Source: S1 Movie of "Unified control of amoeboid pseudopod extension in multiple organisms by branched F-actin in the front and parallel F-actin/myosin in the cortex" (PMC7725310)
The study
The author records when and where pseudopods start and stop extending in Dictyostelium wild type and mutants, and in a few other cell types, to learn what controls the timing of extension.

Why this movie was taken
It shows one of the Dictyostelium strains analysed, wild-type AX3 cells expressing dominant active Rap1 (RapAG12V) from an inducible promoter. Rap1 is a small GTPase that regulates myosin filaments. The supplement describes the movie as phase contrast of three cells moving in buffer. The cells also carry Ral-GDS-GFP (a sensor for Rap1-GTP) and cytosolic RFP, but this greyscale file shows no fluorescence; a companion movie shows the sensor signal for the same cells. It is a single panel of 136 by 134 pixels, 109 frames, with no printed clock or scale bar. Recordings of this strain are listed at 1 s per frame, which probably applies here; the pixel size of this file is not stated.

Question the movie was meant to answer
How do cells with constantly active Rap1 extend pseudopods, in number, size and timing, and how do they change shape and move?

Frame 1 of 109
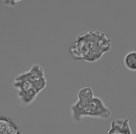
These Dictyostelium amoebae crawl by extending pseudopods, protrusions driven by branched actin that grows against the membrane. In other work on wild-type cells, a pseudopod extends for about 13 s and then stops, and new ones are largely held back meanwhile (PMC2668753), while cortical actin and myosin II filaments hold the sides and rear still. Rap1-GTP normally appears in the front half of the cell (PMC7877599), where it promotes adhesion and loosens myosin filaments. RapAG12V stays GTP-bound, so the movie asks what happens to the number, size and timing of pseudopods when that cue is no longer confined to one place.

At the start, the three complete cells have no single clear front. The largest is broadly spread, with small ruffles or knobs along much of its margin and a folded fringe at one end. Its neighbour bears several short projections on one flank and blunt lobes at its two ends, opposite a smooth side. The third has a rounded lobe and two pointed corners joined by a concave edge, which suggests attachment at the corners with cortex pulled taut between them. A single frame cannot show which protrusions are growing. The round cell at the margin is barely spread and gives no sensor signal in the companion recording, where the other three do, so it probably expresses little of these constructs; it may also be dividing or unhealthy.

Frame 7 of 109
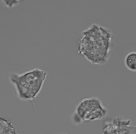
The cells extend and withdraw protrusions at several sites within a few frames, so none has yet committed to a single front. The largest cell pushes out a narrow side projection by frame 4 and loses it by frame 6. Meanwhile its ragged upper margin advances as a broad front and the folded fringe at its old end is drawn in, so actin growth probably continues along a wide arc.

The middle cell withdraws its lower lobe but stays tethered by a thin retraction fibre, and its short flank projections give way to one blunt one. The third cell absorbs its round lobe and shortens both corners, showing that cortical contraction still works despite RapAG12V. Its remaining corner knob is blurred and probably raised, which weakens my earlier reading of taut, attached corners.

Retracting a lobe that size in three frames would be very fast at 1 s per frame, so the true interval may be longer.

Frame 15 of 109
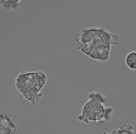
Each cell now extends several protrusions at once, and its body hardly travels, as expected if Rap1-GTP is not restricted to one front. The third cell shows this best: by frame 10 it has three arms around a compact body. One lengthens through frame 11 and is shorter by frame 14, while the upper arm broadens and divides. The arms start blurred and then sharpen, so they probably grew above the surface and came down toward it.

The largest cell's broad upper front has stalled and smoothed, so it did not become a lasting leading edge. Instead, a thin side spike at frame 12 is followed by a clear, flat sheet, probably a dense actin network that excludes organelles, while small ruffles persist on the opposite side.

The middle cell loses its retraction fibre and pushes a broad, granule-filled lobe out of its formerly retracting lower end from frame 10, which frays into spikes by frame 15. Its side knob first widens, until frame 13, and is then absorbed together with the upper lobe. Retraction at the lower end therefore did not fix a lasting rear; perhaps myosin filaments are too weakly maintained to suppress new protrusions.

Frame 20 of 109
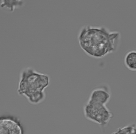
Protrusions now have different fates: some fill with cytoplasm, while another stays a thin sheet. In the third cell all three arms swell by frame 17, then two are absorbed into the body. The upper one takes in granular cytoplasm and by frame 20 is a broad lobe joined by a waist, so the cell becomes elongated. Contraction of the losing side may push cytoplasm into the arm whose cortex yields most, so competition between protrusions survives RapAG12V, at least briefly. A faint new projection on that lobe hints at a front.

The largest cell keeps its sheet but reshapes it, forking it into two ribs by frame 16 and then broadening its base along the flank. Its body does not flow in, perhaps because the sheet is poorly attached. Its opposite ruffles, persistent until frame 18, are absorbed by frame 20 as the body rounds.

The middle cell swells two rounded lobes on one flank and adds smaller projections elsewhere, still without a single front.

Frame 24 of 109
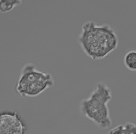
The cells turn over their protrusions within a few frames, and those protrusions end either by cytoplasm filling them or by withdrawal. In the largest cell, the side sheet shortens and rounds by frame 22, then granular cytoplasm reaches its edge by frame 24 while the opposite flank moves inward slightly. The body, which had not followed the sheet at frame 20, now advances into its base as the sheet itself draws back, so the two meet. Yet the cell does not build on that step, and instead grows a forked projection on its far side.

The middle cell absorbs both lobes by frame 23, so contraction remains strong locally. Its upper projection lengthens into a finger by frame 22 and is shorter by frame 24, while paired knobs emerge where the side lobe had been.

The third cell extends projections from both ends and a flank, which weakens my hint of a single front. Its waist fills in and its outline contrast fades, so it is probably flattening onto the surface, as Rap1-driven adhesion would favour.

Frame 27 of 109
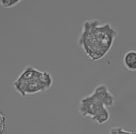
Separate protrusions now merge into broader ones, so actin growth probably spreads sideways along the membrane rather than stopping at each site. In the middle cell the paired knobs splay into a fork by frame 25, the gap between them fills by frame 26, and granular cytoplasm occupies the resulting cap by frame 27. Its small knobs at the opposite end also join into a thin ridge as the upper finger is absorbed, leaving two opposed active ends.

The largest cell lengthens its fork and adds a second pointed projection at the other upper corner, while one flank contracts and the lower end tapers. That is its clearest polarity so far, but the tapered end has not advanced, so this is shape change rather than travel.

The third cell fills lobes at both ends around a deepening notch and keeps small flank projections.

The large cell at the margin withdraws about half a cell width in three frames, implausibly fast for crawling at 1 s per frame; the interval is probably longer, unless it is loosely attached.

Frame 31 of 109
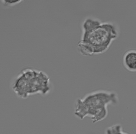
Loss of a fixed rear continues: in the largest cell, a new protrusion opens beside the tapered end that I read at frame 27 as its clearest polarity. It starts as a faint veil at frame 29 and by frame 31 is a thin, rounded sheet with almost no granules, probably actin-filled and not yet entered by cytoplasm. The tapered end has meanwhile rounded and drawn in, so contraction and protrusion act side by side. The upper fork fuses and fills into a lobe, while granules gather centrally within a clearer rim, as if cortical actin excluded them all round.

The third cell grows fingers from one flank by frame 29, then webs them into a broad, pointed sheet. The opposite lobe narrows into a stalk with a blurred tip, probably as its cytoplasm is squeezed back, giving a new but untested polarity.

The middle cell replaces its two active ends with small spikes and knobs around much of its margin, and its two round vacuoles fade, through emptying or a focus shift.

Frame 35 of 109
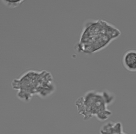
Cytoplasm in the largest cell now flows into spaces its protrusions opened. The clear sheet beside the tapered end takes in granules from frame 32 and becomes continuous with the body by frame 34, while the opposite corner lengthens into a granule-filled point. The upper lobe blurs, probably lifting off the surface, and is almost gone by frame 35. Its contraction may help push cytoplasm into the two ends. Granules disperse from the centre as the clear rim disappears, so any cortical exclusion was brief. The cell ends smooth-flanked and elongated, but with two opposed ends rather than one front.

The third cell does not carry out the polarity I suggested: its stalk persists and forks by frame 34, its sheet breaks into a ragged fringe, and its lower lobe sprouts a forked tip around a rounded body.

The middle cell's spikes at both ends thicken into stubby lobes and ruffles while its upper margin smooths, so protrusion is again concentrated at opposite ends, perhaps because cortical myosin still restrains the flank between them.

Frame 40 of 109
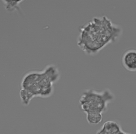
The cells switch between smooth and protrusive margins within a few frames, so cortical restraint seems temporary and local, as might be expected if RapAG12V weakens myosin filaments. The largest cell, smooth-flanked at frame 35, draws in its pointed corner by frame 37 and replaces it with a blurred, organelle-poor veil. A spike rises nearby from frame 36, and by frames 39-40 small projections line one flank and both ends while the opposite flank stays smooth. Its two-ended polarity has dissolved without the body travelling.

The middle cell does the reverse, absorbing one side knob and a lower lobe while its remaining ruffles consolidate into two opposed arms. These presumably pull against each other.

In the third cell, the ragged fringe shrinks and the old forked lobe rounds up and is mostly absorbed by frame 39. Beside it, a thin ridge at frame 37 becomes a ruffled lobe, then a smooth one filled with cytoplasm by frame 40. Protrusion onset and collapse thus proceed side by side.

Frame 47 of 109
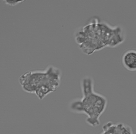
Some protrusions persist and sharpen while others are resorbed, and cells still put out new ones from several sides. In the largest cell, the blurred veil persists from frame 40 and sharpens into a square-ended lobe by frame 45, so it probably settled onto the surface. By frame 47 granules have reached its base but its outer part is still clear, as if dense actin kept organelles out. The opposite side turns its small spikes into ribs and a thin sheet, so this lobe does not suppress protrusion there, and the body still hardly travels.

The third cell replaces its ragged fringe with a long upper arm and a blurred, probably raised side arm. Its older upper arm rounds and is gone by frame 47, while its lower lobe drains to a stalk with a flared foot, perhaps held by adhesion at the tip.

The middle cell absorbs its lower arm and merges the other into a ruffled end, so the opposed pull I suggested did not last. Vacuoles appear in its new pointed flank lobe, possibly contractile vacuoles or macropinosomes.

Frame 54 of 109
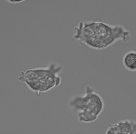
Contraction now clears the flanks of the two larger cells and leaves protrusions mainly at opposite ends, so RapAG12V has not abolished cortical restraint. In the largest cell, the lower sheet breaks into knobs by frame 49 and is absorbed. A small upper veil widens through frame 52 and then collapses, and a clear rounded bud swells from the margin beside the neck at about frame 50 and is gone by frame 53. The square-ended lobe narrows and sprouts a forked tip while staying poor in granules, so the cell has not committed its body to that side.

The middle cell absorbs its pointed flank lobe by frame 51, and the vacuoles there are lost from view. It keeps a small ruffle at one end and a blurred, probably raised, forked arm at the other.

The third cell withdraws its long upper arm to a stub while its drained stalk refills and merges with the body, probably with cytoplasm pushed from the shrinking arm. Its protrusions now face one side, opposite a smooth convex margin, but the body has barely moved.

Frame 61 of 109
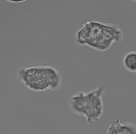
The cells collapse old protrusions and start new ones at separate sites, so contraction clears the margin without leaving a lasting front. In the third cell, the lower lobe is absorbed by frame 56 as the blurred side arm broadens. That arm then sharpens and takes in granular cytoplasm by frame 60, consistent with a raised protrusion settling onto the surface. Meanwhile the upper stub lengthens into a point and a clear, thin sheet opens at the lower end, leaving three active corners rather than the one-sided pattern of frame 54.

The middle cell loses its forked arm, which shrinks to a stalked knob by frame 57 and is gone by frame 61. A large round outline inside it narrows to a small ring by frames 59-60, possibly a closing macropinocytic cup or an emptying contractile vacuole. Blurred veils then appear at both ends.

The largest cell shortens its arm to a stub while an adjacent flank bulges into a corner, probably as contraction returns cytoplasm to the body.

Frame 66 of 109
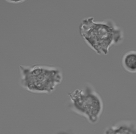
The cells trade one set of protrusions for another within a few frames, with contraction at one corner running alongside actin growth at the next. In the largest cell, one corner sharpens to a point at frame 63 and is gone by frame 64, as if an attachment let go. The neighbouring upper corner then builds a knobbed lobe with a granule-poor zone by frame 66, probably dense actin. A forked tip and a blurred, probably raised veil also appear on other sides, so the cell turns triangular around a nearly stationary body.

The third cell's clear lower sheet rounds into a lobe by frame 63, then shrinks to a knob by frame 66. Its upper point withdraws and a blurred veil takes its place, while its side arm breaks into ruffles and fine spikes.

In the middle cell, one veil condenses into a knob that bears a thin, filopodium-like spike by frame 66. The other is lost before small knobs form there. Ring-like outlines reappear inside, possibly vacuoles refilling.

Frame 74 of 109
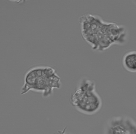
Contraction smooths one end of the two smaller cells while actin growth continues elsewhere, so both gain a rear-like side, though neither body travels far. The third cell absorbs its lower knob by frame 69 and rounds that end. A blurred side spike is lost by frame 73, while its upper veil becomes a finger and then a sharper, knobbed arm, probably settling toward the surface.

The middle cell loses its fine spike by frame 67 and rounds that end by frame 70. Its opposite end extends two prongs that curve like a claw at frames 70-71 and meet around a bright, ring-like body at frames 72-73, which is no longer distinct in the granular cap by frame 74. This may be a macropinocytic cup closing over fluid, or only two projections fusing. Yet a flank leg persists, and a thin forked projection grows beside the rounded end from frame 71, so this polarity is leaky.

In the largest cell, cytoplasm enters the knobbed upper lobe and the forked lower tip broadens, while the blurred veil sharpens at its base: three sites progress together. A large ring-like vacuole disappears between frames 67 and 69, possibly contractile vacuole discharge.

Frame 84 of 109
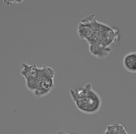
Contraction holds the largest cell's flanks straight between three corners, and protrusion persists at all three, so restraint and actin growth are separated in space but not resolved into one front. Its side veil narrows to a point by frame 77 and shrinks to a knob with a thin veil by frame 81. The lower ruffle takes in granular cytoplasm from frame 79, becomes a waisted lobe and sprouts a side projection by frame 84, while the upper corner also broadens and fills.

The middle cell does not keep the rear I described at frame 74: its fork is absorbed, then by frame 81 ruffled lobes form around that end and the opposite one. Its dark outline fades as it squares off, probably by flattening onto the surface. Dark-centred rings inside could be macropinosomes or vacuoles.

The third cell keeps its rounded rear yet gains no ground. Its arm becomes a smooth finger by frame 79, then retracts to a stub as a spike grows beside it. Its more compact, haloed body suggests weaker spreading.

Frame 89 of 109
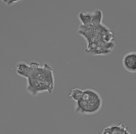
Paired projections again become single lobes as actin growth probably fills the gap between them, and cytoplasm follows. In the largest cell, two upper prongs diverge by frame 86, a web spans them, and by frame 89 they form a long, square-ended lobe with cytoplasm inside. Meanwhile the side corner ruffles, then is drawn into the flank, where a dark, bright-edged hollow may be a macropinocytic cup or just folded membrane. One shoulder pulls in and frays into small spikes, and the waisted lower lobe merges into a broad base. The three-corner balance of frame 84 has thus shifted toward the upper end, without the body clearly following.

The middle cell fills its forked arm into a blunt lobe while its opposite flank straightens. Its large internal ring shrinks and is lost by frame 89, consistent with vacuole emptying or macropinosome shrinkage.

The third cell absorbs its stub as its spike doubles and then fills. By frame 89 that lobe has shortened to a waisted, ruffled bud, and small projections emerge on a lower flank while the rear stays round.

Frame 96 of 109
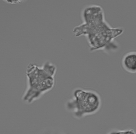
The largest cell now commits cytoplasm to its upper end: granules fill the square-ended lobe, which becomes a thick column and advances slightly while the opposite margin draws in. The body that lagged at frame 89 has begun to follow, probably squeezed forward by rear contraction. Even so, this step does not silence the flanks. The frayed shoulder grows into a forked arm, the opposite ruffles become a pointed projection between frames 93 and 94, and a blurred, probably raised protrusion persists near the rear.

The middle cell reverses again, withdrawing its filled arm to a ruffled corner by frame 94 as its lower leg lengthens into two prongs and a blurred lobe broadens. Filling with cytoplasm therefore does not secure a protrusion.

The third cell absorbs most of its bud and extends blurred veils from the same side, so its round rear persists. Its small vacuoles give way to one large one by frame 93, possibly through fusion or contractile vacuole filling.

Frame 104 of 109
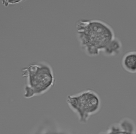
Contraction now cancels the largest cell's commitment to its upper end: the filled column shortens from frame 97 and is gone by frame 103, its granules back in a rounded body. The step I read at frame 96 as the body following was therefore not sustained. The pointed side projection is absorbed too, leaving a smooth convex margin. Meanwhile the opposite side gains probably actin-rich edges: a faint veil at frames 100-101 becomes a ragged fringe and a square lobe by frame 104, and the blurred protrusion sharpens, probably settling onto the surface. The forked arm shortens to ruffles.

The middle cell shortens its two-pronged leg to a flared foot as its upper blurred lobe merges into a rounded flank. Against that flank a vacuole swells to about a third of the cell's width by frame 101 and loses its outline by frame 104, as a contractile vacuole would fill and discharge. Fine projections appear beside it by frame 101 and mostly withdraw, so this side is not fully quiet. The slit-like upper corner rounds into a knob.

The third cell's veils sharpen into a cytoplasm-filled, pointed arm and a thin leg. Its rear has stayed round since about frame 69, the longest-lived polarity here, yet two diverging protrusions may prevent net travel.

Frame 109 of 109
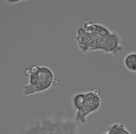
Even the most rear-like margins now reopen. The third cell's round side sprouts a small bud from frame 106 that becomes a rounded knob by frame 109. Its pointed arm meanwhile rounds into a smooth bulge, and its leg shortens and then lengthens again, so that rear was persistent but not fixed. The middle cell again sends thin projections from its rounded flank, now a feathery cluster, while its flared foot widens into a ragged sheet, probably by sideways actin growth. At its upper corner the rounded knob turns bright and a second round bud replaces two short spikes by frame 107; these could be blebs or cups seen from the side.

The largest cell fuses its fringe and square lobe into one broad edge, with a folded, possibly macropinocytic cup beside it. Cytoplasm fills the opposite protrusion by frame 109, stretching the body between two ends.

Across the movie, protrusions start, merge and collapse at several sites together, and each body ends within about a third of its diameter from its start. The companion sensor recording shows Rap1-GTP around most of each cell's margin, which fits an unconfined cue; myosin was not imaged and there is no wild-type comparison, so cause is not shown.

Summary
Dictyostelium pushes its membrane out with branched actin, while cortical actin and myosin II hold the rest and pull back losing protrusions. RapAG12V should remove Rap1's confinement to one front and weaken myosin filaments. This file shows neither, but the companion recording shows the Rap1-GTP sensor around most of each cell's margin, somewhat stronger at protrusions in the two larger cells. From frame 1 all three cells protruded at several sites at once, and protrusions appeared, merged, filled with cytoplasm or collapsed within a few frames (seconds if the interval is 1 s; lobes lost in three frames suggest it may be longer). Contraction still worked: lobes were absorbed by frames 7 and 23, and flanks cleared by frames 35 and 54. Polarity formed but failed. The largest cell filled an upper column by frame 96 and lost it by frame 103. The third cell kept a rounded rear from about frame 69, then budded there from frame 106. The third cell's outline area fell by about a quarter from its peak near frames 37-54 and stayed low from about frame 73; the middle cell shrank only in the last frames, while the largest stayed broadly spread. Bodies ended within about a third of a cell diameter of where they began, although the largest was half a diameter away near frame 95.

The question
Partly answered. The cells extend many protrusions together, often two to four active sites per cell (frames 15, 47, 84). Sizes range from fine spikes and small knobs to thin sheets and lobes nearly as wide as the body (frames 27, 47, 109). Starts at one site overlap with growth or collapse at others (frames 40, 66, 74). Most protrusions change or vanish within about ten frames, though the third cell's side arm persisted from about frame 44 to beyond frame 60. The cells switch between elongated, three-cornered and compact shapes with little net travel. This fits other work, in which only 32% of new pseudopods start at the front in starved Rap1G12V cells, against 86% in wild type (PMC7877599). Exact durations and sizes cannot be given: the interval and scale are unconfirmed, some protrusions lie out of focus, and there is no wild-type comparison here. Causation by Rap1 is therefore not shown.

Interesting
1. Neighbouring protrusions fuse: forks become webbed, then fill with granular cytoplasm (frames 24-27, 84-89). Actin growth may spread sideways between sites, or separate folds may simply join; at frames 70-74 two prongs of the middle cell closed around a bright, ring-like body, as a macropinocytic cup would. The joining is fairly certain, its mechanism is not. Image an actin marker such as LifeAct, with a sensor for Arp2/3 activators and fluorescent dextran, at higher resolution.

2. Blurred protrusions sharpen before granules enter (frames 40-47, where granules reached only the base, and 54-60). They may grow above the surface and fill once attached, so adhesion could help decide their fate. In the companion recording the largest cell's blurred veil stays at background through frame 42 and gains sensor signal as it sharpens by frame 46, as expected if it entered the imaging plane, although later Rap1 activation there would look the same. Moderately sure of the order, less of the height. Combine confocal z-stacks with TIRF or interference reflection, and repeat on low-adhesion surfaces or in talin mutants.

3. Smooth, rounded, clear buds appear briefly in the largest cell (frames 50-52) and on the two smaller cells from about frames 104-109, where the movie ends before their fate is known. They could be pressure-driven blebs, favoured by a weakened cortex, or macropinocytic cups seen from the side. Low confidence. Check whether actin is initially absent from the bud membrane, add fluorescent dextran to test for uptake, and inhibit myosin II.

